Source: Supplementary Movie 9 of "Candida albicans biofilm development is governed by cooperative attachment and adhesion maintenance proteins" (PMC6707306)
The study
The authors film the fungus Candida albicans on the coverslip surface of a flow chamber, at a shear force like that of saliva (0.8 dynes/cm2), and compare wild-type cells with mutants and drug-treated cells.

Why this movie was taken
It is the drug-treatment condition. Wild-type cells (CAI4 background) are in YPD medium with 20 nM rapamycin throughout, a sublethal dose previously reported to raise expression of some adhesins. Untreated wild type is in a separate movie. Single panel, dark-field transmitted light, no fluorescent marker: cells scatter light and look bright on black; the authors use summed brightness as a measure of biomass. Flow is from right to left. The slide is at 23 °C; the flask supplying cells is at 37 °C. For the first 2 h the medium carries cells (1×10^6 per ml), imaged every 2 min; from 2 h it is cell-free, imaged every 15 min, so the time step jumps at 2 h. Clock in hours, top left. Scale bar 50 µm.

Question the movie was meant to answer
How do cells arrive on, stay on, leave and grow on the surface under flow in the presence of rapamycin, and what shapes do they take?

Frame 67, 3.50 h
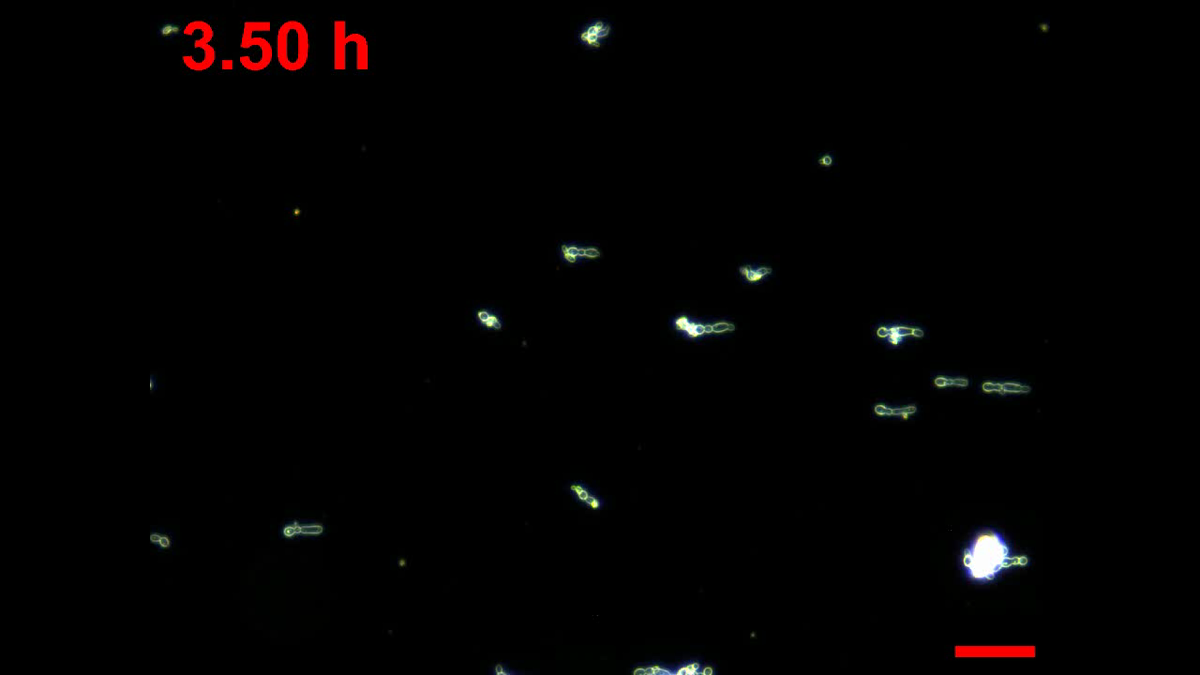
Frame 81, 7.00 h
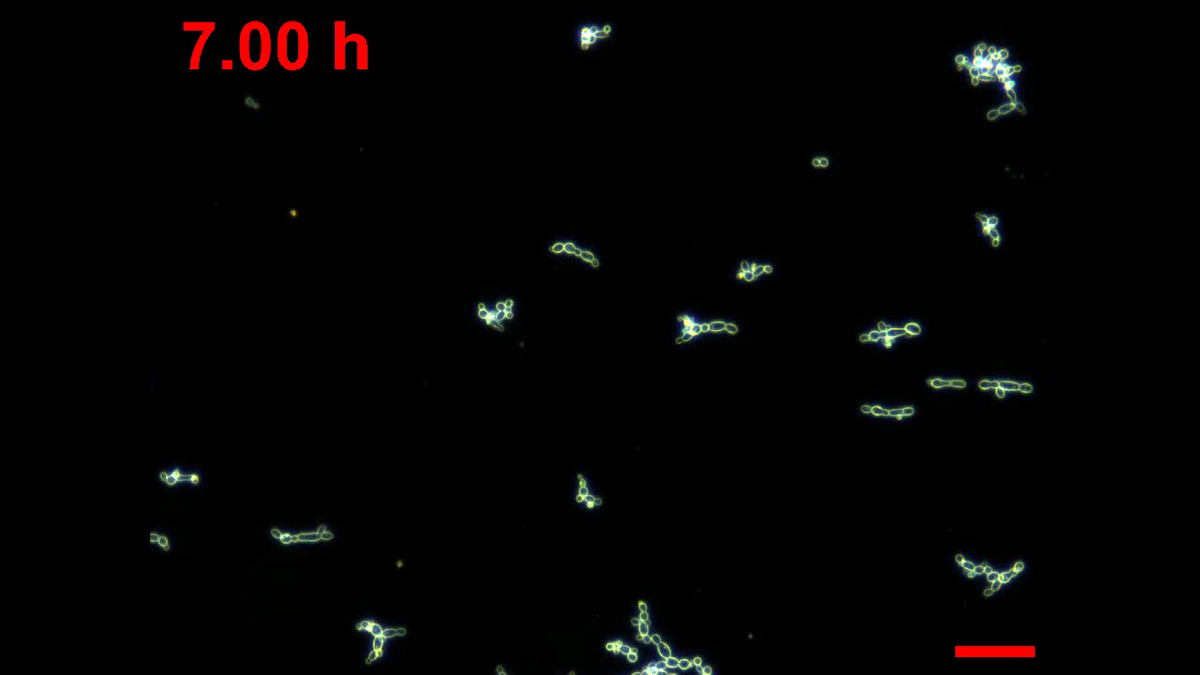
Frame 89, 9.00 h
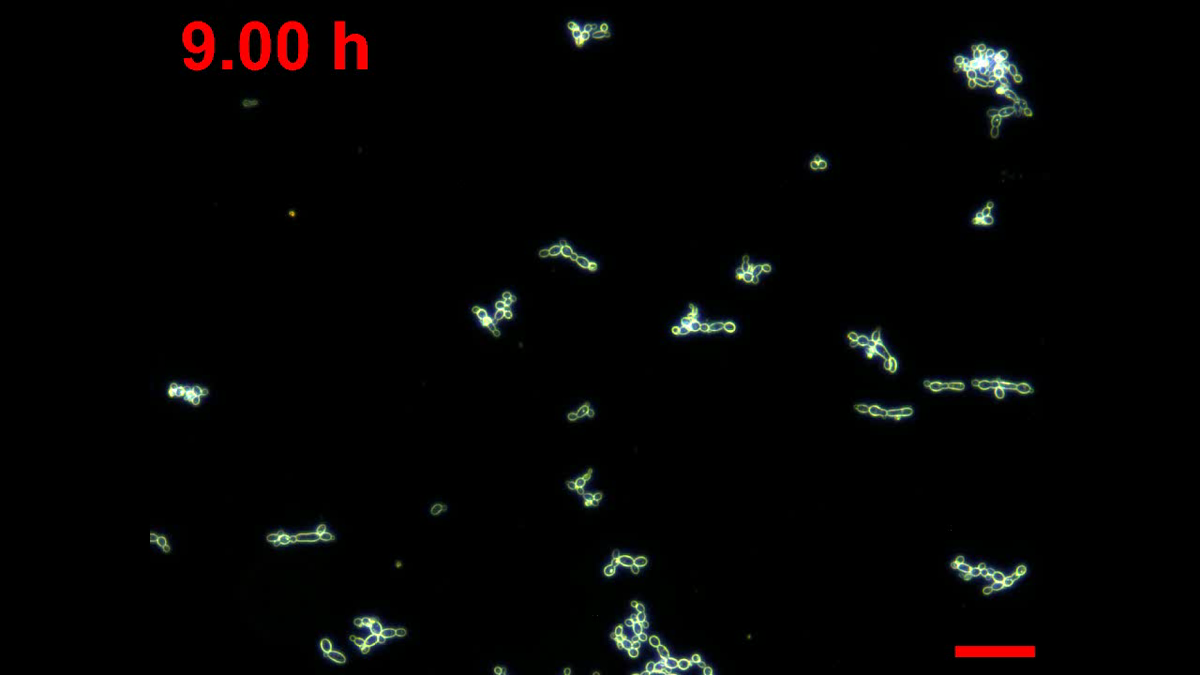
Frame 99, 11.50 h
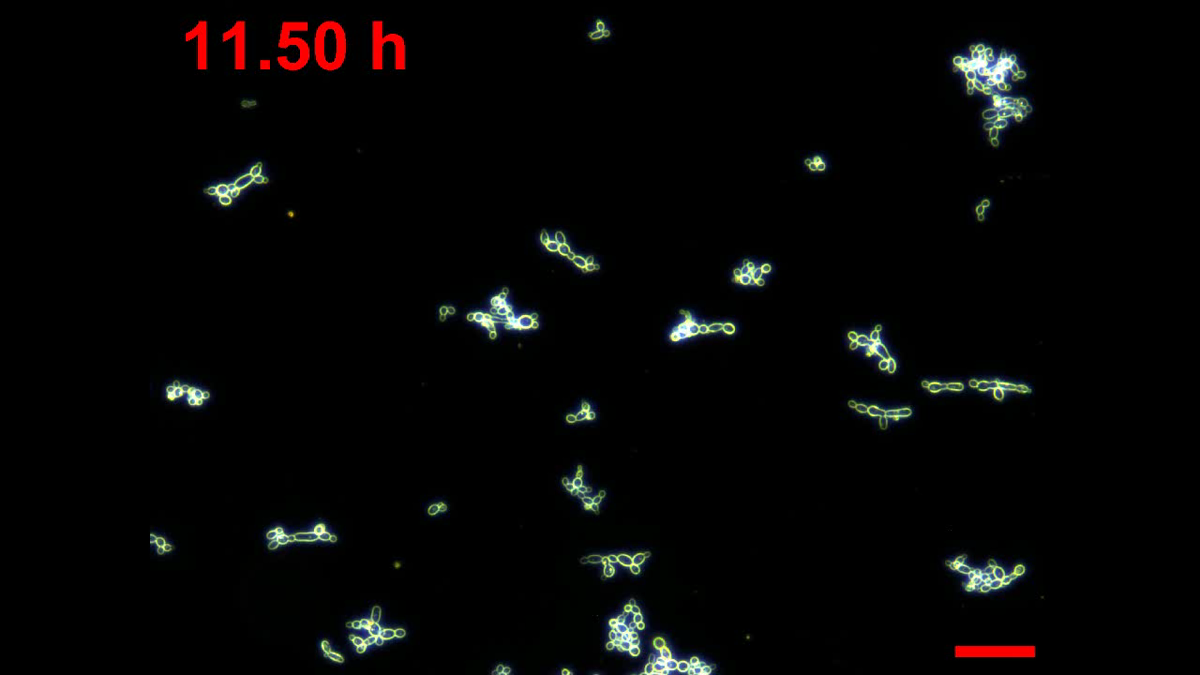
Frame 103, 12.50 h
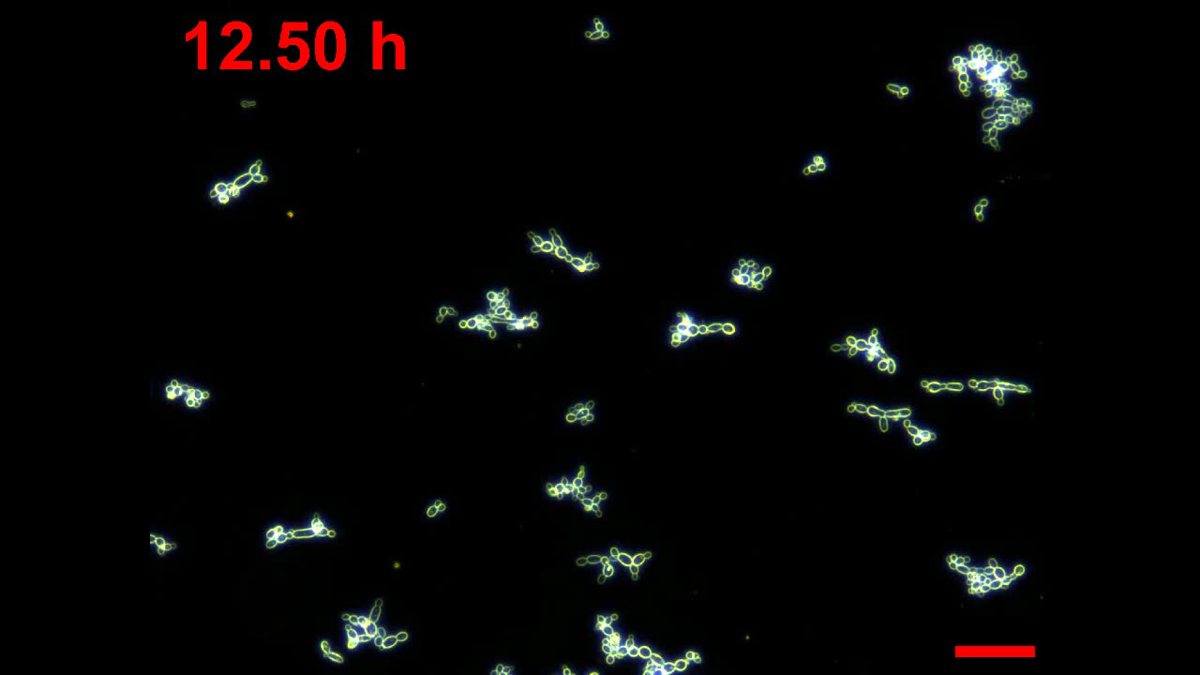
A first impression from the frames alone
Daughters mostly stay on the mother colony and founders hold for hours under rapamycin, while colonies grow slowly. Seen: most small founders stay in place between bouts and become compact branched rosettes of oval cells, so most visible daughters are retained rather than washed away. My earlier measurements put summed losses at about 1.1 times the area present here, against 3.7 times in the untreated movie, with slower growth here. Established: rapamycin inhibits TORC1 and at this dose was reported to raise ALS1 and ALS3 transcripts. Inference: the drug may strengthen maintenance of adhesion, and not only first contact, at a cost to growth. The alternative is that slow growth keeps colonies small and drag low. One field per condition.

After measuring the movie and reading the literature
Rapamycin: fewer early losses, slower growth, already reported
In one film each, low-dose rapamycin went with slower Candida growth and fewer sudden colony losses in the first 10 hours under flow (18 of 21 groups held from 5 to 10 h, against 7 of 50 untreated), but steady loss and later loss were no lower than untreated, and the source paper already reports the early gain, the slow growth and the slight late reversal.

What could not be tested comes first. There is one rapamycin movie and one untreated movie, so no drug effect can be replicated here, and neither adhesins nor slowed growth can be manipulated.

The first reader said that under rapamycin most colonies hold for hours and keep their daughters while growing slowly. The description is right. Of the groups present at 5 h, 18 of 21 were still in place at 10 h, against 7 of 50 untreated. Isolated held colonies grew at 0.085-0.106 per hour in area, against 0.226-0.287.

Three measurements go against reading this as stronger maintenance in general. From 10 to 17.75 h, 21 of 26 drug-treated and 31 of 38 untreated groups held, with equal loss per area. Second, outside sudden bursts, early loss was no lower with drug: 0.065 against 0.062 per hour at 5-10 h, equal or slightly worse at matched size. Third, close-ups show untreated colonies becoming rafts of retained daughters just as drug-treated ones become branched rosettes. Retaining daughters is ordinary here.

The early gap is therefore a matter of bursts: 8 of 30 intervals in the untreated field and 2 of 30 with drug. Shuffling intervals gives p of about 0.007 for that difference, but only within these two fields. It survives size matching, so small colonies with low drag do not explain it. It may reflect the untreated movie. That field's covered area fell by a third between 5 and 8 h, while the paper's mean untreated biomass rises smoothly (Fig. 1b). The als1/als3 mutant also lost little early without drug (0.134 per hour), although the paper's average for that strain is no lower than wild type. Single fields mislead in both directions.

The source paper already reports the finding with replicates: slower growth, higher early adhesion maintenance (7.70 against 5.45), slightly lower late maintenance (8.22 against 9.88), a plotted detachment curve, and a movie legend claiming increased maintenance. Its 1.4-fold early difference is much smaller than the 5-fold one here. The authors suggest matrix genes. The adhesin link rests on work in which rapamycin aggregated cells in Spider medium but not in YPD, which weakens that mechanism here, although transcripts may still rise.

Conclusion: the description is true; a modest early effect is probably real (about 0.65, on the paper's evidence); there is no sign of a late, steady or daughter-specific effect; cause and mechanism are untested. All that is added is size matching and burst analysis on one field per condition. Interest is low.

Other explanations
1) Flow disturbances or clump collisions in the untreated field. For: its entire early excess lies in 8 of 30 intervals, often with arrivals and rearrangement; the replicate mean is smooth; bursts also hit the drug field. Against: the paper still finds 1.4-fold lower early CDR. Main cause of the 5-fold size of the gap: about 0.6.
2) Slow growth lowers drag through small size. Against: the early gap persists at matched size, and als1/als3 grows quickly in quiet intervals (0.25-0.29/h) with low early loss. Fewer newly formed, weakly attached cells is not excluded; about 0.3.
3) Survivor selection before 2 h, as few cells attach under drug: untested, about 0.3 as contributor.
4) Matrix gene induction, the authors' suggestion: untested, about 0.2.
5) Elongated founders with more contact: seen under drug and in als1/als3; suggestive only.
6) Segmentation artefact: same direction at two thresholds and two tolerances; unlikely.

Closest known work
Nearest: PMC6707306 (opened), the same experiment with the same conclusion and replicates. What is left: only single-colony size matching and the finding that the gap in this pair of movies is all bursts.
PMC2631134 (opened, passages): 20 nM rapamycin raises ALS1, ALS3 and HWP1 and causes Als1/Als3-dependent aggregation in Spider medium at 37 °C, but no aggregation in YPD at 37 °C, the medium used here; suspension, no flow.
PMC5715965 (opened, passages): same flow system; reduced detachment explains hog1 biomass; no rapamycin in passages read.
PMC5687921 (not opened, search opening only): TORC1 regulators and biofilm formation.

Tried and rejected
Total loss over mean area as evidence: pools early and late and counts a streak of light in frame 62 as biomass. Lower steady loss with drug: tested and not found; quiet intervals are equal or slightly worse with drug. Drug-specific late daughter retention: not found. Low early loss as a drug signature: als1/als3 is similar early, though its paper average is not. A shared event near 7.25-7.5 h: WT, efg1 and ywp1 each lose over 40% around then, perhaps a handling step; the rapamycin field shows arrivals and rearrangement without comparable loss; not pursued. Bud-by-bud tracking not done; overlapping cells in dark field make it unreliable.

